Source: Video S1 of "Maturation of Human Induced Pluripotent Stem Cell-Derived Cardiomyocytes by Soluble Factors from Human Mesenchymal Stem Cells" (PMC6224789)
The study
The authors differentiate human induced pluripotent stem cells (line 253G1) into cardiomyocytes in a bioreactor, then plate them for 3 days alone, together with human bone marrow mesenchymal stem cells, or sharing medium with those cells across a porous Transwell membrane. They compare the cardiomyocytes' structure, movement, calcium signals and metabolism.

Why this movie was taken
It is a raw recording for motion analysis of the cardiomyocytes cultured alone (the "CM" group). It is a single greyscale transmitted-light view, with no fluorescent marker and no velocity colour overlay. The paper notes that these plated cultures also contain other adherent cells, such as fibroblasts. No labels, clock or scale bar are visible in the frames supplied; frame interval and scale are not stated.

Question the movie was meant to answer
Do the cells in this culture move, and if so where in the field, how much and with what timing?

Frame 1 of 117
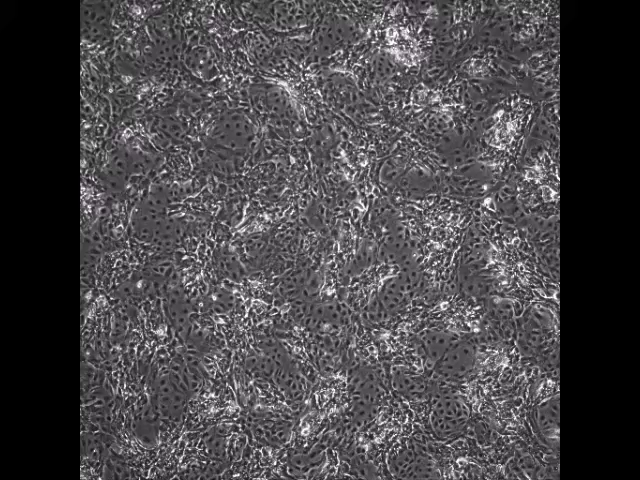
The culture is a confluent sheet of iPSC-derived cardiomyocytes, by the authors' account mixed with other adherent cells, three days after plating without mesenchymal stem cells. Two textures share the sheet: thick, refractile clumps and strands of crowded, often elongated cells, and between them flat islands of well-spread polygonal cells whose dark nuclei are evenly spaced. The thick strands are probably richer in cardiomyocytes and the flat islands in non-muscle cells, but without a marker shape alone cannot settle this.

In cardiomyocytes generally, an action potential opens L-type calcium channels, calcium entry and release from the sarcoplasmic reticulum let myosin pull on actin, and relaxation follows as calcium is pumped away. iPSC-derived cells often fire spontaneously, and gap junctions can spread the beat. Non-muscle cells would be tugged passively, or could slow or block conduction between muscle patches.

The movie asks whether these cells contract unaided, and whether distant strands move together, in sequence or independently. For now the sheet is intact, with few rounded, bright cells and no large bare gaps, so neighbours are close enough to couple mechanically and perhaps electrically. One still cannot show whether they are beating or at rest; this frame serves as the positional reference.

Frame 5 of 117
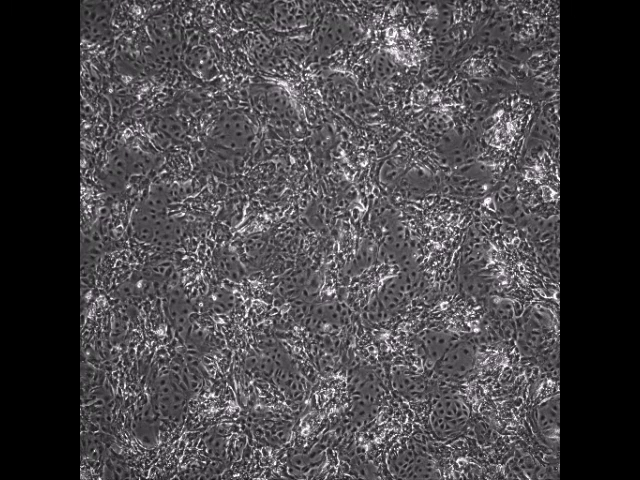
Cardiomyocytes in the crowded strands at one corner of the sheet begin to contract between frames 4 and 5. The change there is confined to the refractile strands and clumps, while the flat islands beside them and the clumps across the rest of the field stay still. The movement is tiny, well under a tenth of the distance between neighbouring nuclei, so it is easily missed by eye. Frames 1 to 4 flicker everywhere, islands included, which is compression settling and hides any motion before this point.

The likely cause is that these cells have fired: calcium has risen and myosin is pulling. Starting in one group of strands, with neighbours still slack, suggests that excitation arises there or arrives there first from outside the field. A single start cannot tell a spreading beat from one locally active patch, and the movie reports shortening, not voltage or calcium.

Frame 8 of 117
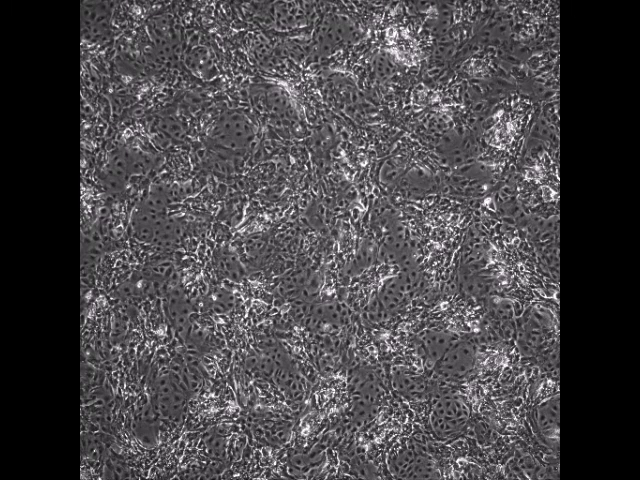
The contraction spreads across the sheet from the strands where it began. Between frames 5 and 7 it recruits the next strands and clumps inward from that corner, and by frame 8 it has passed the middle of the field, while clumps at the opposite corner are only beginning to respond. The nuclei of the flat islands between the active clumps barely shift.

A moving front means that separate muscle patches are not beating independently here: something is passed from one to the next. Gap-junction conduction of the action potential is the most probable carrier, and pulling on a neighbour could add to it. The order of movement need not copy the order of excitation, since in another iPSC-cardiomyocyte sheet a one-way electrical wave evoked contractions with varying delays (PMC7511828). The still islands support the idea that they hold few contracting cells, though a firm grip on the dish would also keep them in place.

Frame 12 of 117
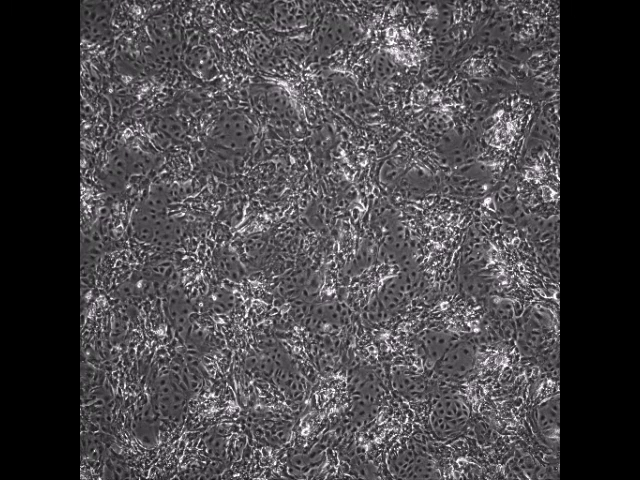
The contraction reaches the opposite corner of the sheet at about frames 8 to 10, where the thick refractile clumps are among the last to shorten, some four frames after the first strands. Each clump moves for about three or four frames and then holds its shortened shape. By frames 11 and 12 motion is reappearing in the strands that contracted first, as they begin to let go.

For a moment, therefore, almost all the muscle patches are shortened together, because the last join before the first release. The pause between shortening and release fits cytosolic calcium staying high enough to keep myosin engaged before reuptake into the sarcoplasmic reticulum and the sodium-calcium exchanger bring it down, although calcium is not imaged. The large, smooth, spread area between the strands and the curved border beside it keep their shape, so little of the pull is transmitted into them.

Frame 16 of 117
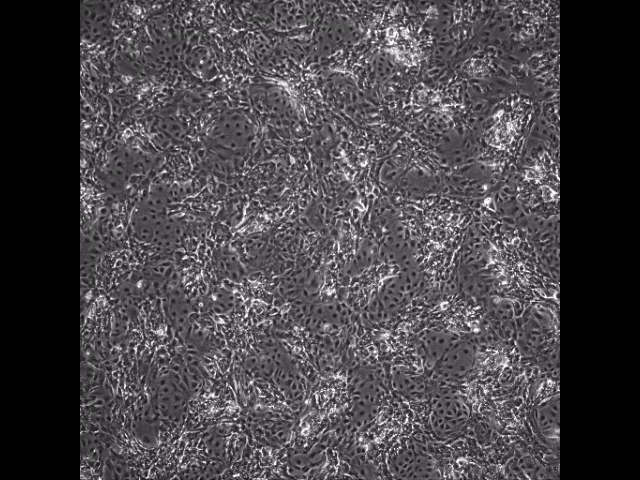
The muscle patches relax in the order in which they contracted. From frame 12 to frame 15 the strands that shortened first lengthen again, and by frame 16 the release has reached the clumps at the far corner. Relaxation is more gradual than contraction, taking about five frames in each clump instead of three or four. The flat islands wedged between clumps keep their nuclear spacing and the dark seam its course.

A slower return is what elastic recoil limited by calcium removal would give. The shared order suggests that each patch holds its contraction for a similar time, so release simply follows the timing of the beat; a separate relaxation wave is not needed. That differs from another iPSC-cardiomyocyte sheet, where spontaneous relaxation began near the centre (PMC7511828). The clumps return close to their starting positions, so the shape change is elastic and leaves no visible strain in the islands.

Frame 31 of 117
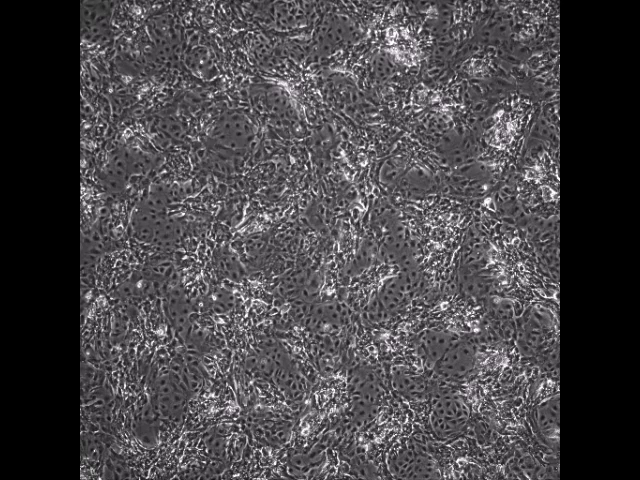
The culture completes its first beat and produces a second. The far clumps finish relaxing by about frame 20, just as the same corner strands contract again, 15 frames after their first contraction. The front crosses the sheet in the same direction, reaching the far clumps by about frame 24. At frame 31 the first strands have nearly lengthened and the far clumps are starting to let go. Frames 16 and 31 look alike because they fall at the same point in consecutive cycles, not because the sheet is still.

Repetition of both the starting place and the path points to one dominant pacemaking source, in or just beyond that corner, driving coupled patches. Independent pacemakers would be expected to change their order. The cells stay attached and the flat islands show no shift matching the beat, so each contraction is small and reversible.

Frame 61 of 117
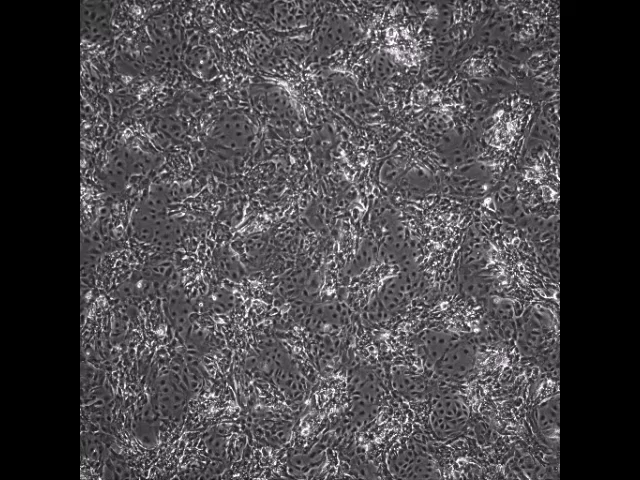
The culture beats regularly through this interval, with contractions starting at frames 35 and 50 in the same corner strands and reaching the far clumps about four frames later. During the beat at frame 35 the front's advance is seen most clearly: first strands at 35, middle of the field by 37, far corner at 39. The first strands start to relax at about 42 and the far clumps at about 46. Frame 61 catches the same relaxing phase as frame 31, two cycles on.

The delay across the field is about a quarter of the cycle, so distant patches are coupled but do not move in unison. The clumps shift by only a few hundredths of the spacing between nuclei, and nuclei in the flat islands show almost no motion. Firm anchorage to a rigid dish, with crowded cells pulling against one another, probably keeps much of the force from appearing as shortening.

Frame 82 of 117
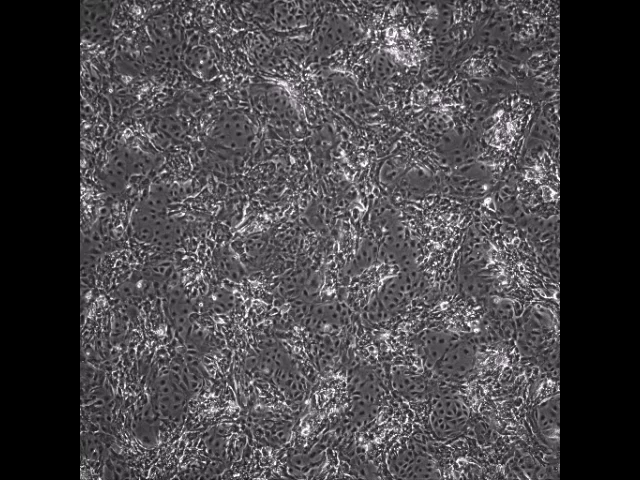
The culture keeps its rhythm, contracting from frame 65 and again from frame 80, so the 15-frame interval is unchanged. Frame 82 falls during the spread of the second contraction: the corner strands have shortened and the front has reached about the middle of the field, but the far clumps are still relaxed.

Measured during the beat at frame 65, most clumps draw in slightly, losing at most a few tenths of a percent of their area, while the flat islands barely deform. The inward movement supports active shortening inside the clumps, as opposed to the whole sheet being shaken. It also strengthens the first guess that the refractile clumps hold most of the cardiomyocytes and the islands mainly non-contracting cells, although only a marker could identify either. The clumps return to the same shape after each beat, so there is no sign of contracture from calcium overload.

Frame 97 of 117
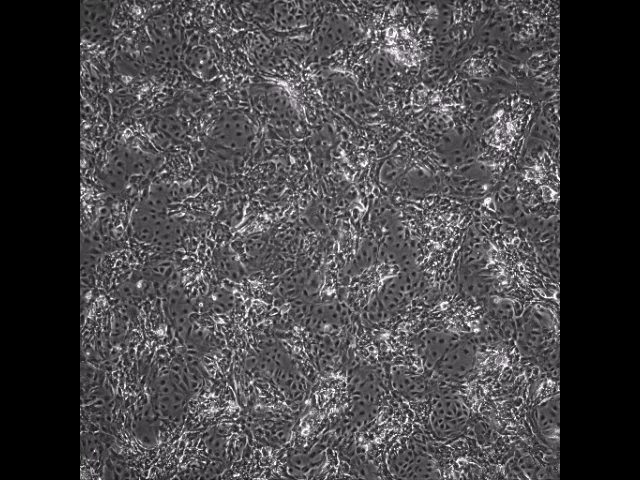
The contraction under way at frame 82 reaches the far clumps at about frame 84; the patches then hold, and relax in the same order over roughly frames 87 to 95. The corner strands contract again at frame 95, and at frame 97 the new front is near the middle of the sheet. Frames 82 and 97 are one cycle apart and catch the front at the same stage, so the sheet looks unchanged between them although it has relaxed and contracted again.

The steady interval and fixed direction show that the source and the path are stable over several beats: no beat is dropped, no reversed front appears and no patch fires out of turn at this resolution. Conduction between clumps is therefore reliable, whether it runs through muscle bridges or across the cells of the islands. The islands themselves keep their nuclear spacing throughout.

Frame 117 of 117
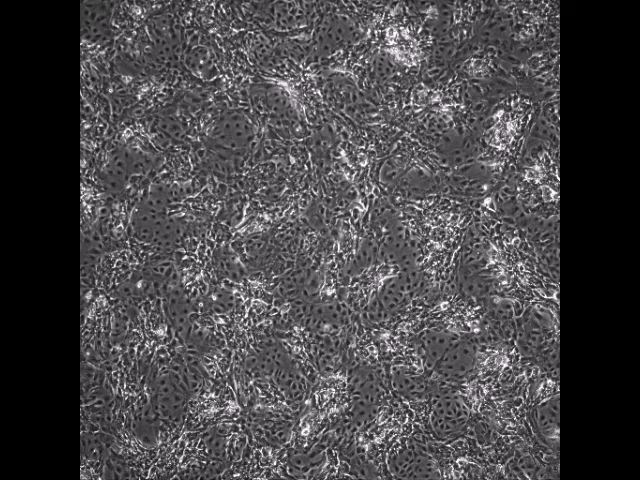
The culture finishes one beat and makes another before the recording stops. The front seen at frame 97 reaches the far clumps by frame 99, the sheet relaxes over roughly frames 102 to 110, and the corner strands contract again at frame 110. The far clumps follow at about 114. The movie therefore ends with most muscle patches shortened and the first ones about to release, not at rest.

Eight contractions have now started, at about frames 5, 20, 35, 50, 65, 80, 95 and 110, with no visible slowing. Cardiomyocytes grown without mesenchymal stem cells thus contract unaided and in a fixed sequence. The refractile clumps and strands carry the rhythm and the flat islands do not, which supports the guess from frame 1 that muscle is concentrated in the clumps. A contraction this small says little about force, because tension against a rigid dish produces almost no shortening.

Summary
The culture is a confluent mosaic in which crowded, refractile clumps and strands surround flat islands of spread cells. The clumps beat spontaneously and regularly. Eight contractions start at about frames 5, 20, 35, 50, 65, 80, 95 and 110, one every 15 frames, with no visible slowing.

Each beat begins in the strands at one corner of the field and sweeps to the opposite corner in about four frames, roughly a quarter of the cycle. A clump shortens over three or four frames, holds briefly, and relaxes over about five, in the same order. The last clumps shorten before the first release, so most muscle is briefly contracted together. The flat islands show almost no rhythmic movement. Cardiomyocytes generally shorten when calcium activates myosin and recoil as it is pumped away; here only the shortening is seen.

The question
The movie answers where and when, and partly how much. The refractile clumps move throughout the field, with rhythmic change detectable over roughly three-fifths of it, and the flat islands do not. Timing is one beat per 15 frames, with a front that repeats its direction. This is best measured in the beats starting at frames 35, 80 and 95. The matching velocity-coloured movie of the same field shows the same sequence. Movement is small: about 0.03 to 0.07 of the spacing between neighbouring nuclei at its peak, which is why single frames look alike. Compression probably reduces this value, and makes frames 1 to 4 unreadable. Beats per minute and true speed need the frame interval and scale.

The bright structure sliding one way in the kymograph is not a moving cell. It is one of at least eleven bright spots that drift in nearly the same direction by different distances, some of them out of focus. They are most simply debris carried in the medium above the sheet. The kymograph line was dominated by one of them and missed the beat.

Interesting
First, a fixed starting corner and direction suggest one dominant pacemaking source, in the field or just outside it. I am confident of the order of movement, less so of its cause: in another iPSC-cardiomyocyte sheet, a one-way electrical wave evoked contractions with varying delays (PMC7511828). Voltage imaging over a larger field would locate the source.

Second, a delay of a quarter of a cycle could mean slow conduction between clumps, perhaps along winding muscle bridges or through non-muscle cells. This is a guess. Voltage or calcium mapping with connexin-43 staining would test it, as would pacing from the opposite corner.

Third, the clumps contract and the islands stay still, so muscle probably lies in the clumps. Other work finds that pre-epicardial cells condense iPSC-derived cardiomyocytes into dense, connected, beating aggregates (PMC8370973); whether the non-muscle cells here do the same is unknown. Troponin T and vimentin staining of the same field would show who is who, and traction-force microscopy would show how much force the small movement hides.

